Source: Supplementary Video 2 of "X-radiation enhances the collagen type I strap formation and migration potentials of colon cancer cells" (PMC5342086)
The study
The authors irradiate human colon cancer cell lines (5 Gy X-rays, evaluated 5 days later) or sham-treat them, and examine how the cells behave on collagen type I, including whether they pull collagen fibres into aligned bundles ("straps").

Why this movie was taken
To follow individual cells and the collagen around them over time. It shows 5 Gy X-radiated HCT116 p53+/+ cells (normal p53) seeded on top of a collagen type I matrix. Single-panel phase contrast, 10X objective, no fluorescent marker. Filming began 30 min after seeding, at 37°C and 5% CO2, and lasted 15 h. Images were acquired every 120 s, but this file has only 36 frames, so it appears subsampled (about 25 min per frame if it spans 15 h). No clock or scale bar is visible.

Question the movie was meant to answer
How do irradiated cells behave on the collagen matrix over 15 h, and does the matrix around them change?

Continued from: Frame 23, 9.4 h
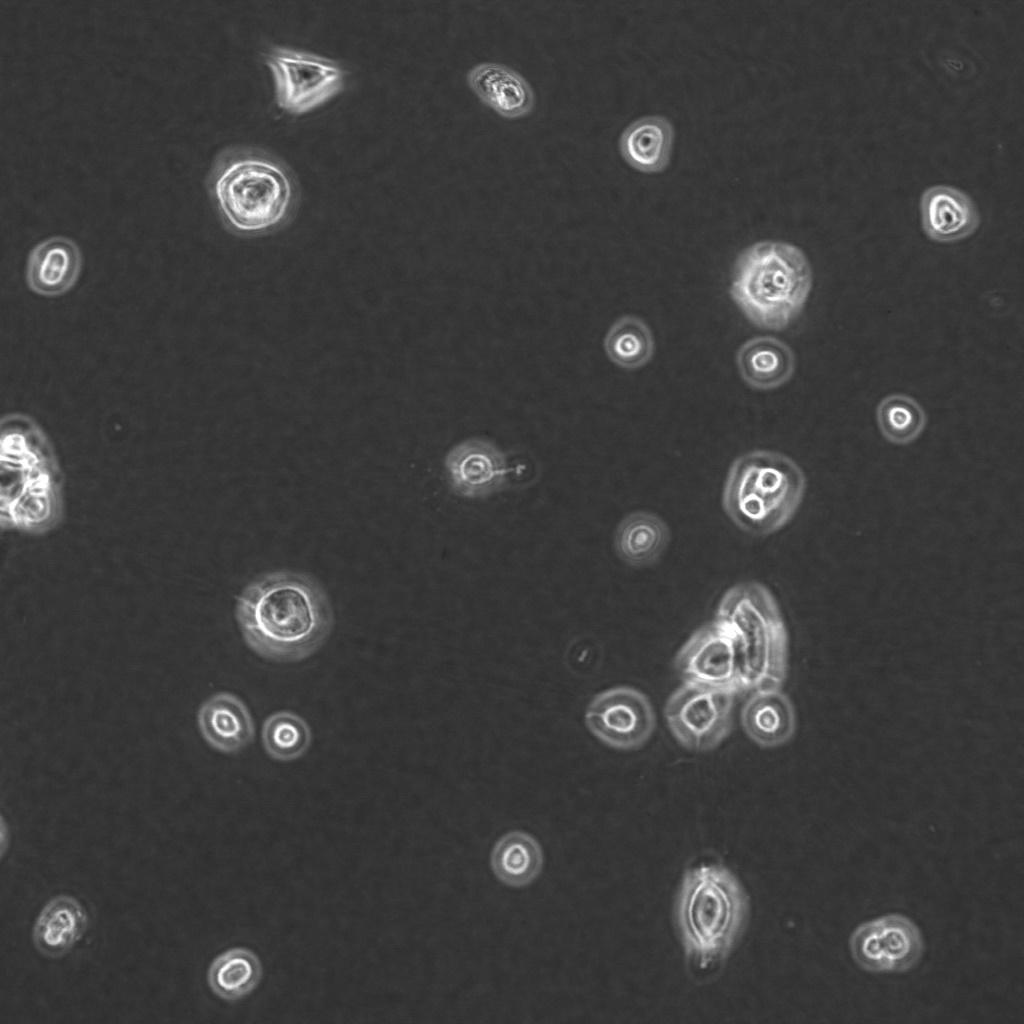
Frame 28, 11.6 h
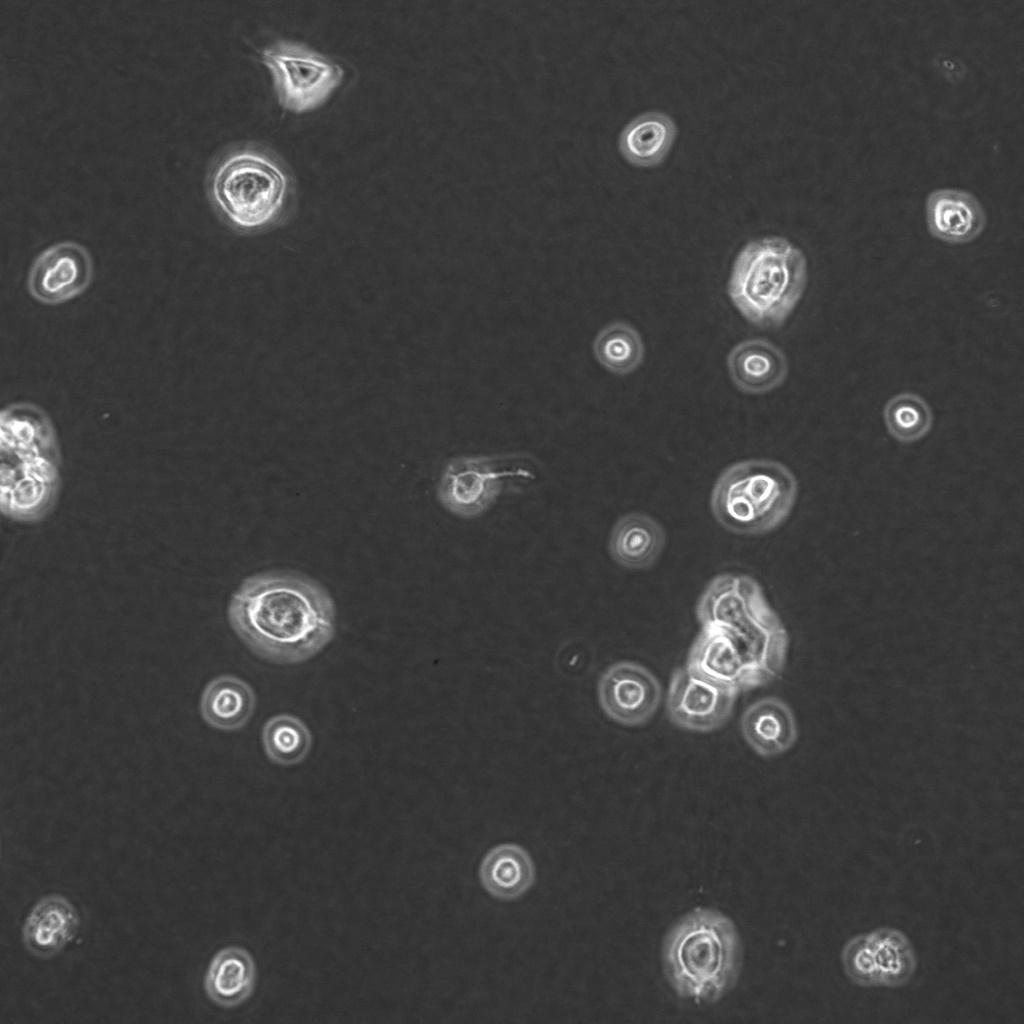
Contractile tension now makes and breaks cell contacts reversibly, while the aligned texture in the collagen holds. The cell that parted from the cluster's lower side stretches back toward it, meets the middle cell by 10.7 h, presses against it at 11.1 h and separates by 11.6 h, so the earlier break was not a permanent loss of adhesion. The small right-hand cell detaches too.

The elongated large cell shifts away from the cluster and rounds again. The faint parallel lines between them do not disappear: they now span the widening space, in line with its former axis. Fibres aligned by earlier pulling and then kept by the gel would behave this way; retraction fibres left behind by the receding cell are the main alternative. The giant on the left stretches between two opposite points, suggesting new bipolar tension.

The lower-right pair diverges: from 11.1 h one of the two bodies turns rough and granular while its sister stays smooth, perhaps early degeneration after a damaged division, although blebbing would look alike.

The granular cell brushes past a neighbour and leaves the field by 11.6 h, while most cells barely travel. The two bodies above the cluster remain within one outline.

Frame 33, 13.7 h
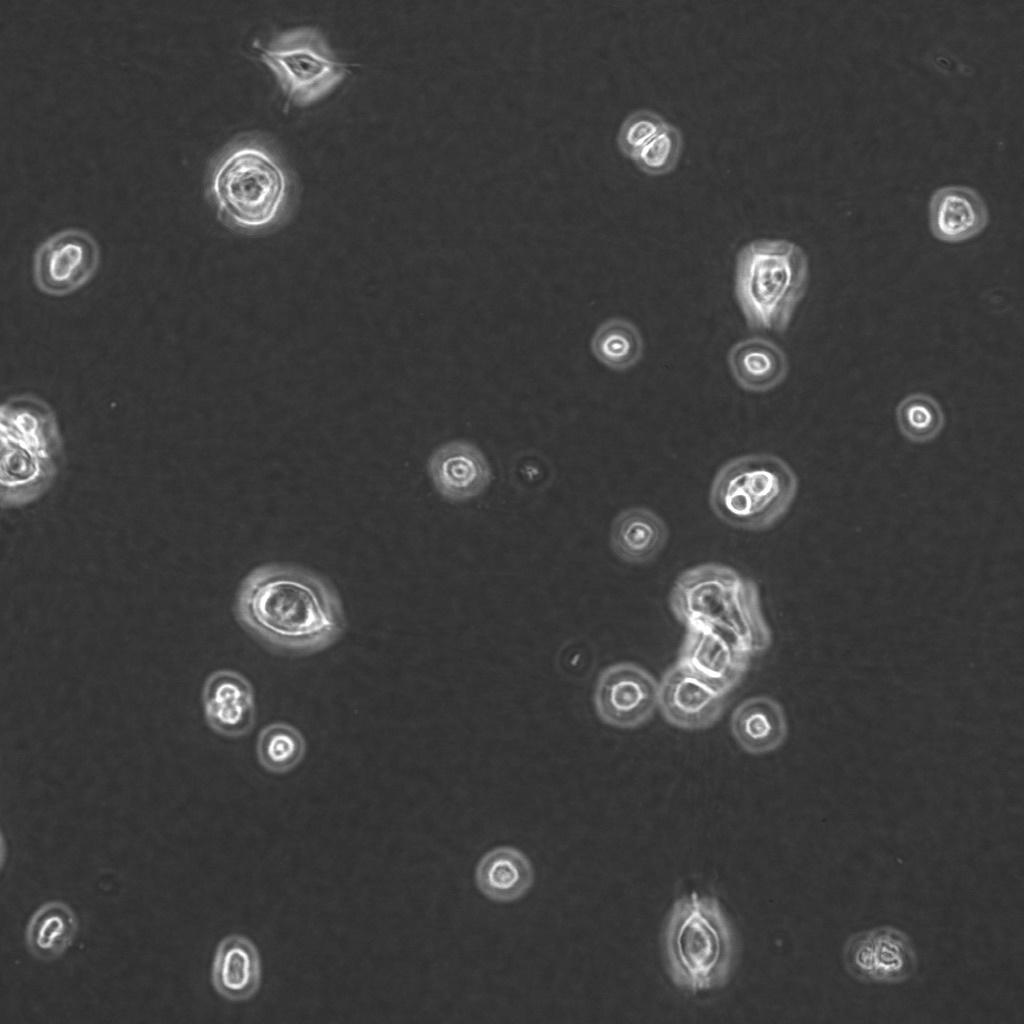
At least one irradiated cell appears to complete division. The small isolated cell above the upper-right large cell rounds at 12.0 h, then forms two bodies with a clear boundary at 12.4 h that persists. With no neighbour close enough to join it, this is the strongest division so far and suggests escape or recovery from arrest. The upper cell of the small pair on the left elongates at 13.3 h and becomes lobed at 13.7 h, too recently to distinguish division from blebbing.

Tension is also becoming more directional. The elongated large cell narrows into a sharp spindle aimed at the cluster, and the parallel lines between them are more strongly aligned than before, while the collagen to either side shows no such order. This is best read as an incipient strap, a thin band of collagen pulled taut between the partners, though far fainter than a mature bundle and not distinguishable here from fine cell processes. Fine lines beyond the pointed cell's corners could likewise be pulled fibres or processes.

The central cell loses its thread by 12.9 h and rounds, leaving a fragment, so the tether probably broke. The lower-left cell regains contact with the cluster by 13.3 h.

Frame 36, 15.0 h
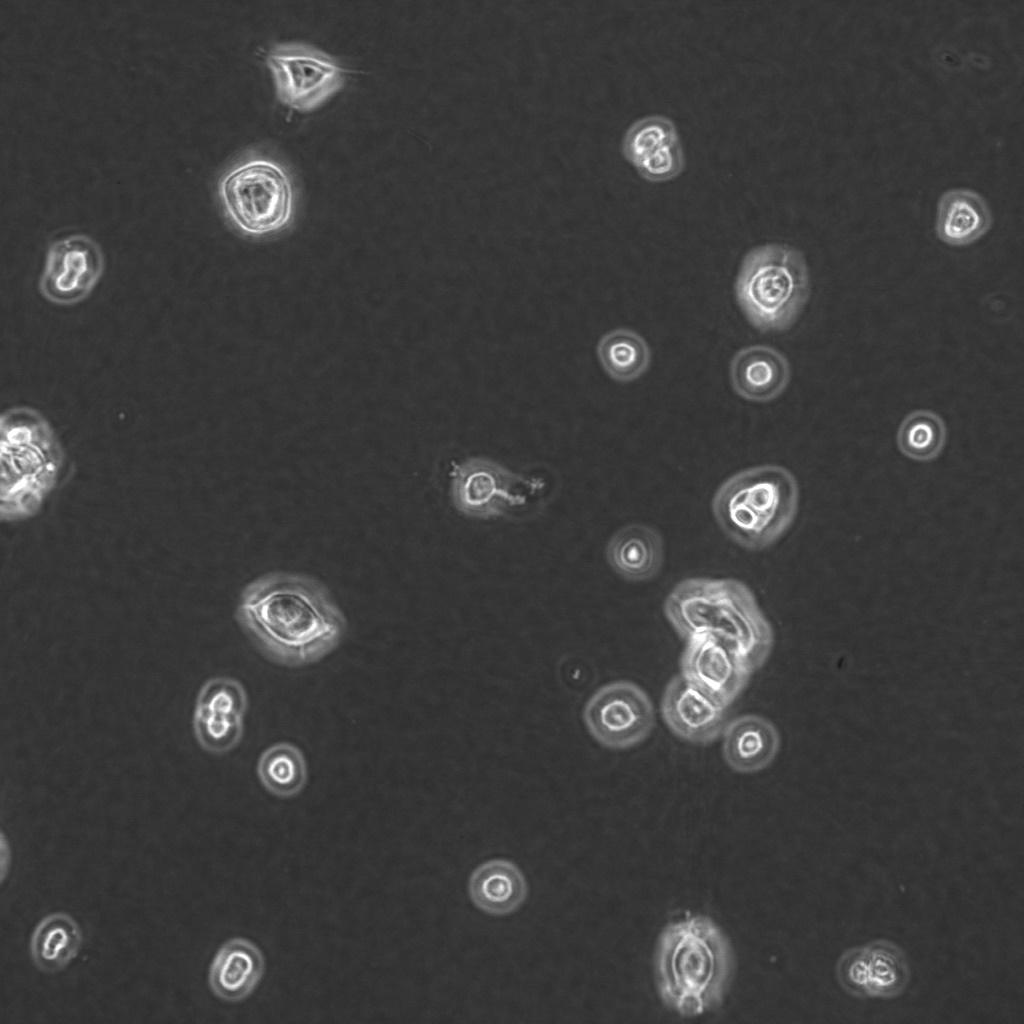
By the end, at least one more irradiated cell has probably divided. The upper cell of the small pair on the left, lobed at 13.7 h, resolves into two bodies that move further apart, favouring division over blebbing. The upper-left cell, which has carried a waisted outline on and off since its two-body stage, is clearly two-lobed again by 14.6 h but still has not parted. The bottom pair also remains a single oval, so these may be daughters that stay pressed together or cells whose cytokinesis failed.

The central cell extends an irregular process by 14.6 h that reaches toward the abandoned fragment by 15.0 h. Renewed protrusion, perhaps along residual membrane or fibre, could explain this, as could early breakdown.

Contacts stay reversible: the lower-left cell overlaps the cluster at 14.1 h and separates by 15.0 h, while the small right-hand cell returns. The upper-right large cell retracts its tail, and the spindle blunts, so cell tension is not sustained. The shared downward shift of cells and particles is drift.

The parallel lines between the spindle and the cluster nevertheless remain to the last frame. Over 15 h these cells attach, spread, pull intermittently and probably leave one faint, aligned band of collagen, but no thick strap.

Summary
Irradiated HCT116 cells probably grip collagen through integrins and pull on it with actomyosin, while cadherins hold neighbours together; none of these molecules is labelled. Rounded cells at 0.0 h spread flat rims by 2.1–3.4 h, and the giants spread too, more slowly. During the first 4.7 h the cells converge across the field, by about 3% in the first 0.9 h and then ever more slowly; after 6.4 h no inward movement is detectable. Gel contraction fits, but settling could do the same. Traction and cell–cell adhesion then appear to compete: the cluster rearranges from 3.4 h, one contact parts at 9.0 h, re-forms at 10.7 h and parts again at 11.6 h. Polarity is mostly short-lived. The elongated large cell alternates between spindle and rounder shapes, whereas the pointed cell near the top keeps three sharp corners late in the movie. Most cells barely travel; a granular cell crawls far faster between about 4.7 and 11.6 h. Several smaller cells probably divide (5.1, 5.6, 12.4 and 13.7–15.0 h, with less certain cases at 0.9 and 6.4–6.9 h), but no giant divides.

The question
The movie answers this partly. The cell behaviour is clear: between 0.0 and 3.4 h cells attach and spread, and afterwards most stay near their starting places, change shape and make reversible contacts (6.4, 11.6 and 15.0 h). The matrix probably changes too, locally. Faint parallel lines appear between the elongated large cell and the cluster by 6.9 h, persist to 15.0 h and become more strongly aligned, while the collagen beside them stays disordered. This is best read as an incipient strap, but retraction fibres or fine processes cannot be excluded, and no thick bundle forms. Short striations between the two-bodied large cell and the small cell above it are a weaker candidate. The sham-treated movie shows no comparable lines, but it holds under ten cells, more widely spaced and without giants, so it cannot show that irradiation is the cause. The file match rests on file order and elimination.

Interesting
First, the large cell above the cluster holds several small compartments at 7.7–8.1 h and two bright bodies within one outline from 8.6–9.4 h to 15.0 h. It could be vacuolated, binucleate or contain engulfed cells. The persistence is certain, the identity is not; DNA and membrane dyes, with one population prelabelled to detect engulfment, would decide.

Second, some probable divisions never part: the bottom pair stays one oval for over 9 h and the upper-left cell stays joined for about 8 h. A sham-treated pair also merged into one outline but separated after about 6 h. Irradiation may delay or block final separation, but with so few cells this is a guess. One daughter of the lower-right pair also turns rough from 11.1 h, perhaps degenerating. Tracking H2B, a p21 reporter and a death dye at the original 120 s interval would test this.

Third, the granular cell moves fast, turns and slides around the large cell. It may be an amoeboid HCT116 cell or a contaminant. I am confident about its speed, not its identity. Lineage-labelled HCT116 cells would settle that, and ROCK or integrin inhibition would test how it moves.

